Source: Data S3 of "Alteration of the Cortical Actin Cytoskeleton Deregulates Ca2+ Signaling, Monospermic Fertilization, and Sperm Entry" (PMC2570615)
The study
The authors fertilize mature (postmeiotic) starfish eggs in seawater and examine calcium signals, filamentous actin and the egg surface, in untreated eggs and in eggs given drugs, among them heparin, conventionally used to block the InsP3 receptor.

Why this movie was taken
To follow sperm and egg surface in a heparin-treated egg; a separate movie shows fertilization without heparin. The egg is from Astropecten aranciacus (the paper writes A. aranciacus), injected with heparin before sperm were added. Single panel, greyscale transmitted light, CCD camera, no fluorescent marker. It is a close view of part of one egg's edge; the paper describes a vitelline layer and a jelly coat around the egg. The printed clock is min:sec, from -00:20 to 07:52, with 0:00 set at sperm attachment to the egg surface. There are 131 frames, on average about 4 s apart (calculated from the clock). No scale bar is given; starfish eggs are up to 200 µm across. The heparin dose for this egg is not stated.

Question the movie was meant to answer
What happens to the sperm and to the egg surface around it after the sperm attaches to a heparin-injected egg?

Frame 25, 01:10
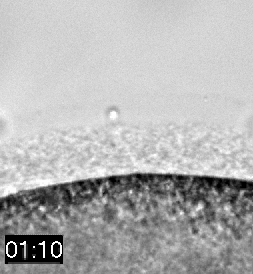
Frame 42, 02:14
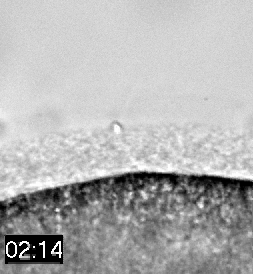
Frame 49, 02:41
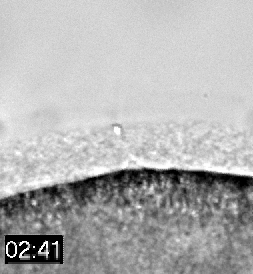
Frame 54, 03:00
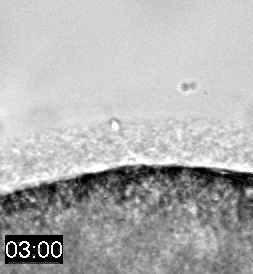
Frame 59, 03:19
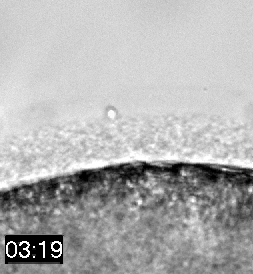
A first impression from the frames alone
Sperm traction reverses in abrupt slips as the vitelline layer starts to separate. Frames show: the head advances through the jelly from about 00:55, stalls, jumps outward at 02:56-03:00, slips again at 03:00-03:04 and 03:15-03:19, and after 03:30 is only carried. It keeps part of its gain. The head looks elongated along its path during advance and rounder after the slips. Known: the acrosomal process normally links sperm to egg and the sperm is drawn in. Inference: a loaded tether slackened, slipped or lost its anchor as the layer separated. The stepwise loss suggests discrete failures rather than smooth pushing by the envelope. Rotation of the head could explain the shape change.

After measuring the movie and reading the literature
Sperm's line to the egg slips in jerks
In one heparin-injected starfish egg, a sperm being drawn steadily through the egg's jelly was suddenly let back out in two episodes, and in the same frames the small bump on the egg surface beneath it sank, as if a stretched line between them had slipped or partly given way.

What is missing comes first: this is one sperm in one egg. The link between sperm and egg is not labelled or resolved, frames are 4 s apart, and no second heparin movie exists. The cause cannot be tested here.

A starfish sperm meets the jelly well above the egg and sends a long actin-filled acrosomal process to the egg surface, after which it is normally drawn in. This egg was injected with heparin, which also over-assembles its cortical actin (Fig. 5), and the sperm was still outside when the movie ended.

The first reader's observation holds. With jelly movement subtracted, the head starts in at about 00:45, travels 21 px at 0.5-0.7 px per frame, slows, and is then let out: 2.7 and 3.9 px in consecutive frames (02:56-03:04) and 5.7 px at 03:15-03:19. The 55 other steps lie between -0.6 and +1.0 px. The slip follows the line of the advance and loses about 57% of it. The jelly drifts smoothly throughout. Between the episodes the head moves in again slightly.

The more telling part was missed. Where the line to the sperm would meet the egg, a small arch rises during the advance, sinks during the first episode, holds, and sinks again in the second. I tested this against the other frames: in 3 of 3 slip steps the arch drops, and these are its three largest drops in 27 steps, in all three windows tried. The site was chosen after viewing, so that rank is descriptive. Opposite movement of both ends is what unloading a stretched link would give. Against a purely local effect, the surface 30-40 px to the left shifts the other way at the first slip step, which I cannot explain.

Slipping, a lost anchor and partial tearing cannot be separated. 'As the vitelline layer separates' is only partly supported: separation is starting to the right, but a gap at the sperm's own site is resolved only around or after the last slip. The head's shape change may be optical or rotational.

In the one untreated movie no comparable reversal occurs in 109 steps. One egg each cannot show that heparin is the cause.

The source paper reports that heparin sperm penetrate the jelly and are 'apparently pushed back', suspects poor anchoring, and prints stills on either side of the slips. The steps, timing and arch collapse were not found there, nor in four related papers read in part. For this sperm they favour loss of traction over pushing.

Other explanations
1. The rising vitelline layer pushes the sperm out (the paper's wording). Against, 3 of 3 slip steps: the layer and jelly drift smoothly while the head jumps relative to the jelly and the bump moves the other way. About 0.07 for the jumps; it does fit the later carrying of the head after frame 60.
2. Recoil of squeezed jelly after pulling or swimming stops, with no link failure. For: squeeze and partial recovery. Against: 1.6 px of squeeze cannot alone give 11.9 px, and the bump collapse needs a link. About 0.10. It may still help drive the outward motion.
3. Flagellar kick or head rotation. The tail is faint in some frames, so not excluded at 4 s, but it does not explain the bump. About 0.05.
4. The bump (a nascent cone) retracts or is reshaped on its own, or a wider surface rearrangement occurs, and this unloads the link. The opposite shift on the left flank at the first slip step is a point for it. About 0.1, partly overlapping the best explanation.
5. Focus, stage or frame artefact. Frame 53 dims about 5%, but the tracked jelly is continuous and the second episode has no dimming. About 0.02.

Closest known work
Nearest: PMC2570615 (the source; passages and four figures opened). Same: failed entry, return of the sperm, suspected poor anchoring. Left as new: the return happens in two abrupt episodes relative to the jelly, with opposite movement of the egg-surface bump, starting before a gap is resolved at that site; this speaks against simple pushing.
PMC10000582 (passages opened): A. aranciacus acrosomal process visible 'as if there is a tether between the sperm head and the fertilization cone', and entry inhibited or delayed when egg actin is altered; no slip in passages read.
PMC7158055 (passages opened): review of actin cones in sperm incorporation, citing Kyozuka & Osanai 1988 and Schatten & Schatten 1980 (neither opened); no slip.
PMC10669828 (passages opened): DTT-treated starfish oocytes; no slip.
PMC2990714 (passages opened): starfish PIP2; acrosomal process contacts cortical actin and appears to promote engulfment; no slip.
Older light microscopy of starfish sperm filaments (Chambers) is a recalled, unchecked lead, and such early papers are outside the searchable set.

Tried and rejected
A threshold measure of the bright band at the bump was unstable. Chord-fit crest angle falls from 13.0° to 10.1° across the slips, but edge angles fail once the layer splits, so it is supporting only. Left-side shifts at the first slip step (x=80 edge, and -30 to -40 px) run against a purely local effect and are unexplained. Contrast enhancement showed the tail but not the tether. The tracked speck was lost. Pixel size is not established for this movie, so no micrometres are given. Eight literature searches were used.

